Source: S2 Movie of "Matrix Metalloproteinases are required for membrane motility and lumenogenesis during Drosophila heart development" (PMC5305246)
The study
The authors film and stain Drosophila embryos lacking one or both of the fly's two matrix metalloproteinases, Mmp1 (secreted) and Mmp2 (membrane-anchored), enzymes that cut extracellular matrix. They examine the cardioblasts, heart-forming cells that lie in two rows, one on each side, and move towards the dorsal midline to build the heart tube.

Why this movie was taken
It is one of a set of live recordings of the matrix around the cardioblasts in different genotypes; this one is an mmp1 mutant embryo. Green is Vkg-GFP, a gene trap that labels Collagen IV (Viking), a matrix component. Single panel, dorsal view, posterior to the right. Confocal stacks of 20–30 µm at 1 µm steps were taken every minute for about 30 min and projected; the printed clock runs from 0 to 29 min. Scale bar 25 µm. Embryonic hemocytes may also be seen near the heart in this set of movies.

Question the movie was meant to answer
Without Mmp1, where is Collagen IV found around the cardioblasts, and how do the two rows behave over time?

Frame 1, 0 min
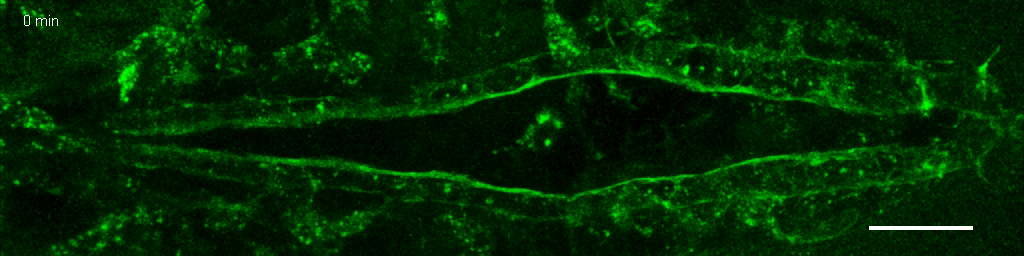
The embryonic heart is being assembled from two rows of cardioblasts, one on each side, which migrate as collectives toward the dorsal midline. In normal embryos, opposite cells meet, adhere and enclose a lumen while keeping step with the closing dorsal ectoderm. Collagen IV, made largely by hemocytes and fat body in fly embryos, builds basement membrane that can support and guide such cells. Matrix metalloproteinases could trim it as they advance. This embryo lacks secreted Mmp1 but should retain membrane-anchored Mmp2, so it tests whether matrix placement and row movement need Mmp1 specifically.

The rows have not yet met. Vkg-GFP forms a nearly continuous seam along each side's midline-facing border, so Collagen IV can reach this border and assemble there without Mmp1. Fainter strands and puncta lie lateral to each seam, probably outlining the rest of the cardioblast and pericardial layer, though the cells themselves are unlabelled. The seams lie about 30 µm apart mid-heart and converge toward both ends, as expected before closure. Granular clusters beside the rows, and one within the gap, are probably hemocytes carrying collagen, although the projection hides their depth. One frame cannot show whether the rows are advancing or stalled.

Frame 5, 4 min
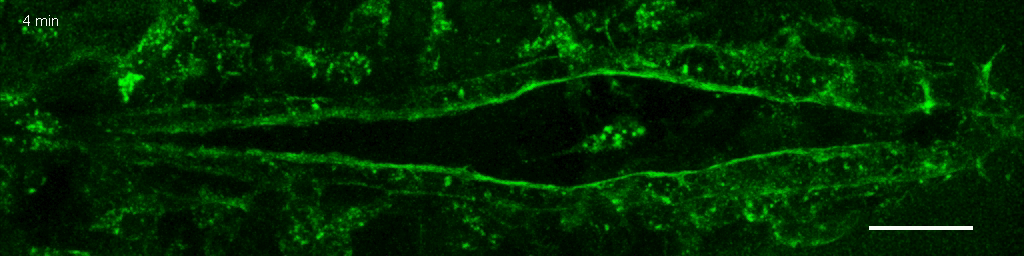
The cardioblast rows are closing, so losing Mmp1 has not locked them in place. At the widest point the gap falls from about 30 to 27 µm. Both rows contribute, but unequally: one carries its Collagen IV seam about 2 µm toward the midline, its partner under 1 µm, and the same row leads along most of the heart. Nearby landmarks hardly drift, so the narrowing and the imbalance are probably real, but four minutes cannot show whether the imbalance persists. Each seam stays continuous along its midline-facing border, suggesting that the matrix travels with the advancing cells.

The granular cell in the gap is crawling, which strengthens its identification as a hemocyte. It moves about 17 µm posteriorly, several times faster than the rows, changing from a ring of granules around a dark centre, perhaps the nucleus or a vacuole, to an elongated body trailing a thin process. The tip of that process stays almost in place from 2 min while the body moves on, as a tail would if its end were still attached. Its Vkg-GFP granules could be newly made collagen awaiting secretion or engulfed matrix.

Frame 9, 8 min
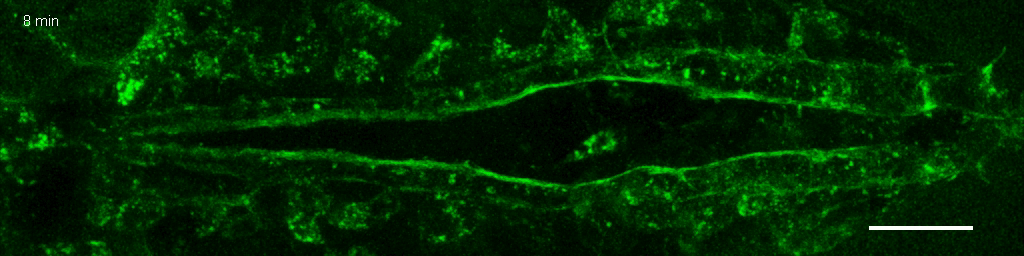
The cardioblast rows are still closing, and the contribution of the two sides is evening out. At the widest point the row that moved less before now carries its Collagen IV seam about 1 µm toward the midline, while its partner adds roughly 0.5 µm there and nearer 1 µm farther anterior, leaving a gap of about 25 µm. The early imbalance has therefore not been fixed on one side, so it is better read as uneven stepping than as one row being held back. In other embryos, cardioblasts take small forward and backward steps every one to two minutes (PMC13227416), which one frame per minute cannot resolve. Both seams stay continuous, consistent with matrix carried on the cell surface.

The hemocyte in the gap has stopped its posterior run. Its front stays put to 6 min while its granular body slides back about 4 µm along the thin process, whose tip does not move. By 7 minutes the process has largely disappeared, leaving a faint spot where its tip was, and the body is compact, with granules again surrounding a dark centre. This fits a cell held by an anchored tail that then lets go or pulls it in, without visibly pulling either seam.

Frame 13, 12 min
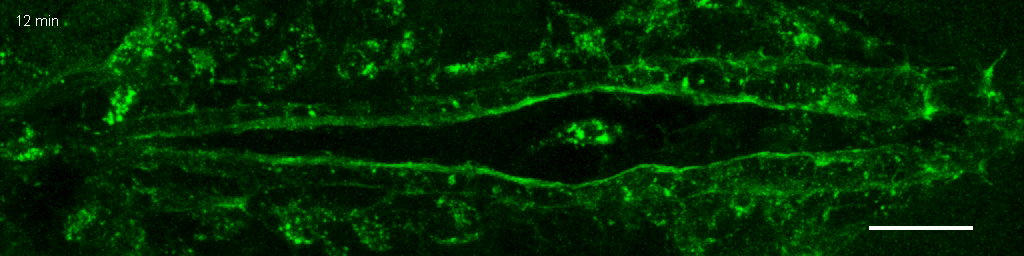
The lead has changed sides: the cardioblast row that moved less at first now supplies most of the closure. At the widest point its Collagen IV seam advances about 2.5 µm, mostly after 10 min, while the opposite row, which led the first minutes, hardly moves, cutting the gap to roughly 22–23 µm. The whole field drifts about 0.6 µm toward the now lagging row, so part of the imbalance is apparent. A fainter Collagen IV strand about 5 µm lateral to the leading seam moves inward by nearly the same amount, so the band between them, probably the cardioblast layer, shifts as a unit rather than the seam peeling away or flattening alone. Uneven pull from the overlying ectoderm, contraction within the row or local release of resistance could explain the switch; these frames cannot separate them, or tie it to Mmp1.

The hemocyte in the gap stays put but reshapes: by 9 min it is a dim spindle about 20 µm long, then a broad, brighter granular body that still carries an anterior process. That suggests renewed probing without net travel. Its signal recovers several-fold within a minute, which fits a change of depth far better than new collagen synthesis.

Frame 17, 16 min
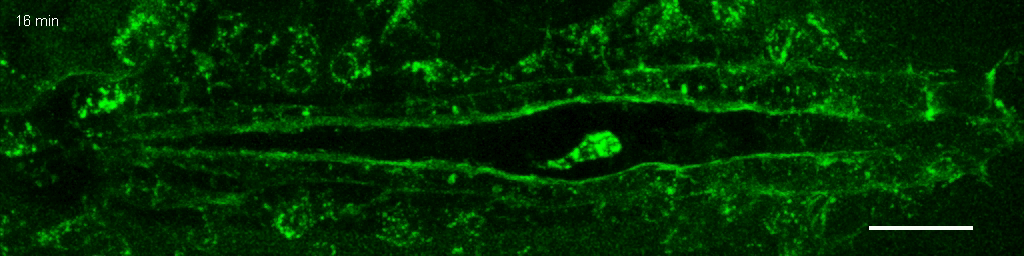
The cardioblast rows keep converging, and the lagging side has begun to contribute again. At the widest point the leading row carries its Collagen IV seam about 2 µm inward, while its partner, nearly still since about 8 min, edges in by roughly 0.8 µm, mostly after 14 min. The gap falls to about 20 µm. Shared drift cannot move both seams inward, though the lagging row's shift is near the measurement limit. The strand and a punctum lateral to the leading seam also advance, so the layer is still moving together. Both seams remain continuous.

The hemocyte in the gap again shows an anterior process by 14 min; process and much of the cell's signal are lost from view at 15, and by 16 a bright, granule-packed teardrop reaches obliquely toward the lagging row. Signal that halves and then more than doubles in successive minutes suggests the cell dips partly out of the imaged depth, so the process need not have been withdrawn. Its body also shifts about 3 µm toward that row, by crawling or carried with the narrowing space. Movement of the lagging seam has begun without clear hemocyte contact, so a pull from this cell is unproven.

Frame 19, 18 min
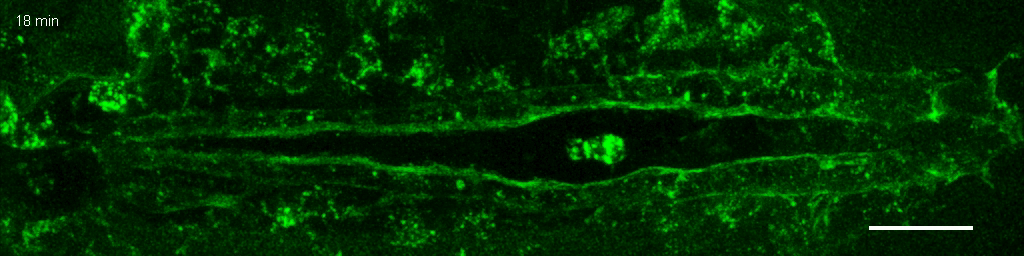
The cardioblast rows close little in these two minutes. At the widest point the gap shrinks by about 1 µm at most, to about 19 µm, and farther along the heart it hardly changes. Both Collagen IV seams shift toward the lagging side, the leading one by nearly 2 µm and the lagging one by under 1 µm, and puncta lateral to each seam move with them. Roughly 0.7 µm of this is embryo or tissue drift, since the ends of the heart shift as well. After allowing for it, the leading row still gains about 1 µm and its partner holds its place. Two minutes near the measurement limit cannot separate a true pause from ordinary unevenness in a steady advance. The seams stay continuous.

The hemocyte in the gap swings its process away from the lagging row to lie along the gap by 17 min, then shortens it by about 5 µm by 18, while its posterior edge barely moves. Such reorientation and retraction fit probing without firm attachment, further weakening the idea that this cell pulls that row.

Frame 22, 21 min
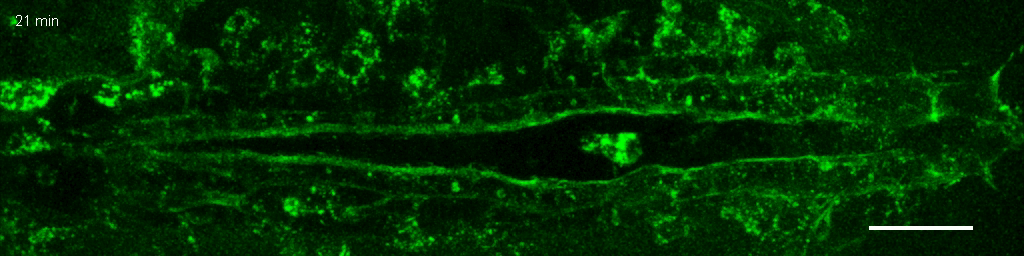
The cardioblast rows are narrowing the gap again, from both sides. At the widest point it falls by about 1.5–2 µm, to roughly 17–18 µm, mostly after 19 min. The lagging row's Collagen IV seam edges inward by about 0.5 µm while the leading seam advances about 1 µm. Because the seams move in opposite directions, drift alone cannot explain the narrowing, though each step is near the measurement limit. The gap posterior to the wide region narrows by a similar amount, whereas farther anterior, where the rows are already close, it changes by no more than about 0.5 µm. Both seams remain continuous.

The hemocyte in the gap resumes crawling posteriorly, about 4 µm at a steady pace and far slower than its first run, with a tapered anterior end that now probably trails as a tail. Anterior to the rows, other granular cells, probably hemocytes, remodel faster: one ring-shaped cluster compacts and then appears as separate granule groups, while another spreads against a thin, arched collagen strand. They may be crawling along this matrix, although projection could mimic contact.

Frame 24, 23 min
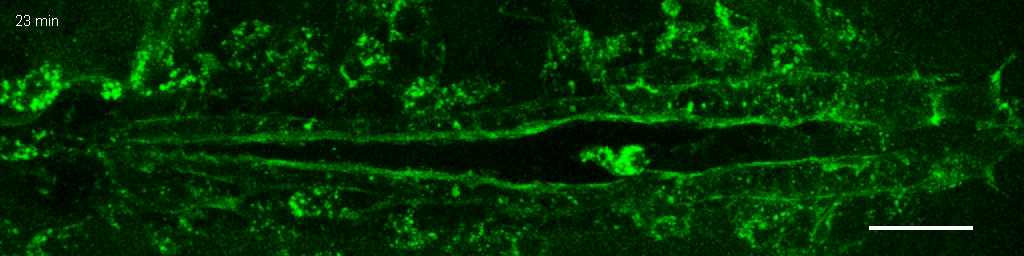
The cardioblast rows keep closing slowly, by a movement partly hidden in drift. Both Collagen IV seams and the puncta beside them shift toward the lagging side, but the leading seam moves about 1.5 µm and the lagging one less than 1 µm, so the widest gap still shrinks by about 0.7 µm, to 16–17 µm, and the gap farther anterior narrows by a similar amount. Agreement along the heart makes this small change more believable than a measurement at one point. The seams remain continuous and smoothly bowed.

The hemocyte in the gap stretches rather than crawling as a whole. Its posterior edge advances about 2 µm while its tapered anterior end stays put, as if the front is protruding before the rear releases. Its body also settles toward the lagging row, by more than the drift, and by 23 min its edge meets that row's Collagen IV seam in projection. It could be using this matrix as a foothold, but depth overlap would look the same, and the seam shows no clear local pull toward it. Lateral to the lagging row, another granular cell, probably a hemocyte, spreads from a compact cluster into a broader ring, or rises into the imaged depth.

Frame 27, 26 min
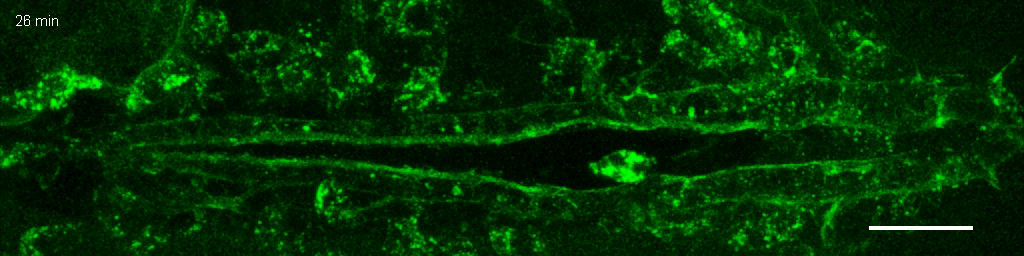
The cardioblast rows stop closing at the widest point but continue elsewhere. The wide gap stays near 16–17 µm while both Collagen IV seams shift about 1 µm toward the lagging side, mostly drift. Farther anterior the gap narrows by about 1.5 µm, to about 8 µm, and posterior to the wide region by just under 1 µm, so the stall is local rather than a halt of whole rows. The seams persist, though the lagging one is faint beside the hemocyte; it was already dim there at 23 min, so local matrix loss is not shown.

The hemocyte in the gap lies obliquely by 24 min, then pulls in its anterior end by about 5 µm and rounds up by 25. This late rear release fits the stretching seen earlier, but brings little net travel.

Anterior to the rows, a small granule cluster elongates and moves about 5 µm along the arched strand to meet a larger hemocyte that spreads toward it. The strand was present before the two met and runs beyond both, which fits matrix better than a process of either cell. By 26 min the granules form one continuous mass, as two hemocytes in contact would in projection.

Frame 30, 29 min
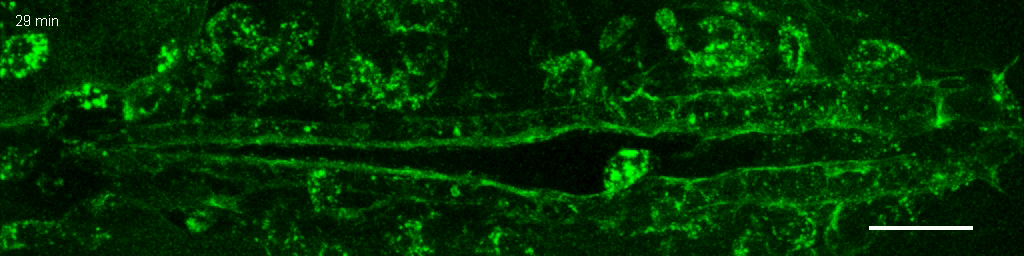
The cardioblast rows are almost still: the widest gap stays about 16–17 µm, with both seams drifting about 1 µm toward the lagging side, and narrowing elsewhere is now only a few tenths of a micrometre. Over 29 minutes without Mmp1, the widest gap has nearly halved and Collagen IV has persisted along both midline-facing borders, but the rows have not met here. The movie ends too early to tell delay from failure.

The hemocyte in the gap withdraws its anterior end by about 3–4 µm and reaches toward the lagging row. From 28 min it overlaps that seam, perhaps gaining a foothold without pulling the row inward. The leading seam kinks inward just posterior to it without visible contact.

Anterior to the rows, the large hemocyte separates from the small cluster by 27 min, rounds up and moves about 9 µm away, fastest between 27 and 28. The cluster remains as a ring beneath the persistent arched strand, so two hemocytes probably touched and parted beside matrix. Fly hemocytes elsewhere repel on contact (PMC4398973), which could explain the departure.

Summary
Two cardioblast rows converge as collectives toward the dorsal midline, where they would normally meet and enclose the heart lumen. Here, without secreted Mmp1, each row carries Collagen IV along its midline-facing border. The widest gap falls from about 30 µm at 0 min to 25 at 8 and 19 at 18, then to 16–17 by 23, and stays there to 29 min with the rows unmet. Averaged along the rows, narrowing is nearly steady until about 22 min, then slows; between 23 and 26 min the wide region has stopped while more anterior parts still close. The lead changes sides: one row moves more in the first four minutes, both move similarly to 8, then the other supplies most of the movement, exaggerated by drift toward its partner.

A probable hemocyte in the gap runs posteriorly by 4 min, reshapes without net travel until 18, then crawls slowly and overlaps the lagging row's seam by 28–29. Anterior to the rows, two probable hemocytes appear to touch by 26 min and then part.

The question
Largely, for this embryo. Without Mmp1, Collagen IV still lines both midline-facing cardioblast borders and persists there to 29 min. Weaker strands and puncta lie laterally, probably on the outer side of the cardioblast and pericardial layer, and granular Collagen IV sits in hemocyte-like cells. The wild-type movie of the same set shows the same arrangement. Its widest gap falls from about 21 to 11–12 µm in 29 min, also without closing and also slowing late, so this mutant, at about 30 to 17, is not visibly slower. In the wild type the two rows contribute more equally. With one embryo each, different starting gaps, uncalibrated brightness, no cardioblast label and no later endpoint, the comparison cannot exclude a mild delay, later failure or an abnormal collagen amount.

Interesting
1. The two rows take turns leading, and after about 10 min one moves much more. Unequal ectodermal pull, contraction within the rows or resistance could cause this. I am confident of the imbalance in the image, but less so in the tissue: the ends of the heart drift the same way by about 3–5 µm, and the mmp2 mutant movie is also one-sided. Labelling cardioblasts and ectoderm in several embryos, with drift correction and laser cuts on each side, would test it.

2. The hemocyte in the gap trails an apparently anchored tail, reshapes repeatedly, then settles against one seam. It might use Collagen IV as a foothold or deposit it, or simply be confined by the narrowing space. The shape changes are clear, but some coincide with abrupt brightness changes that suggest movement in depth, and attachment is uncertain. Unprojected stacks with a hemocyte membrane marker, and hemocyte ablation, would help.

3. The midline seams dim gradually, by about 10–15% overall and about 25% on the leading row in the wide region, while the lateral band keeps its brightness; wild-type seams brighten slightly. Matrix could be thinning or being cut by Mmp2. Uniform bleaching fits poorly, but tilt or depth remains plausible. Confidence is low. Depth-corrected intensity in control, mmp1, mmp2 and double mutants would separate these.

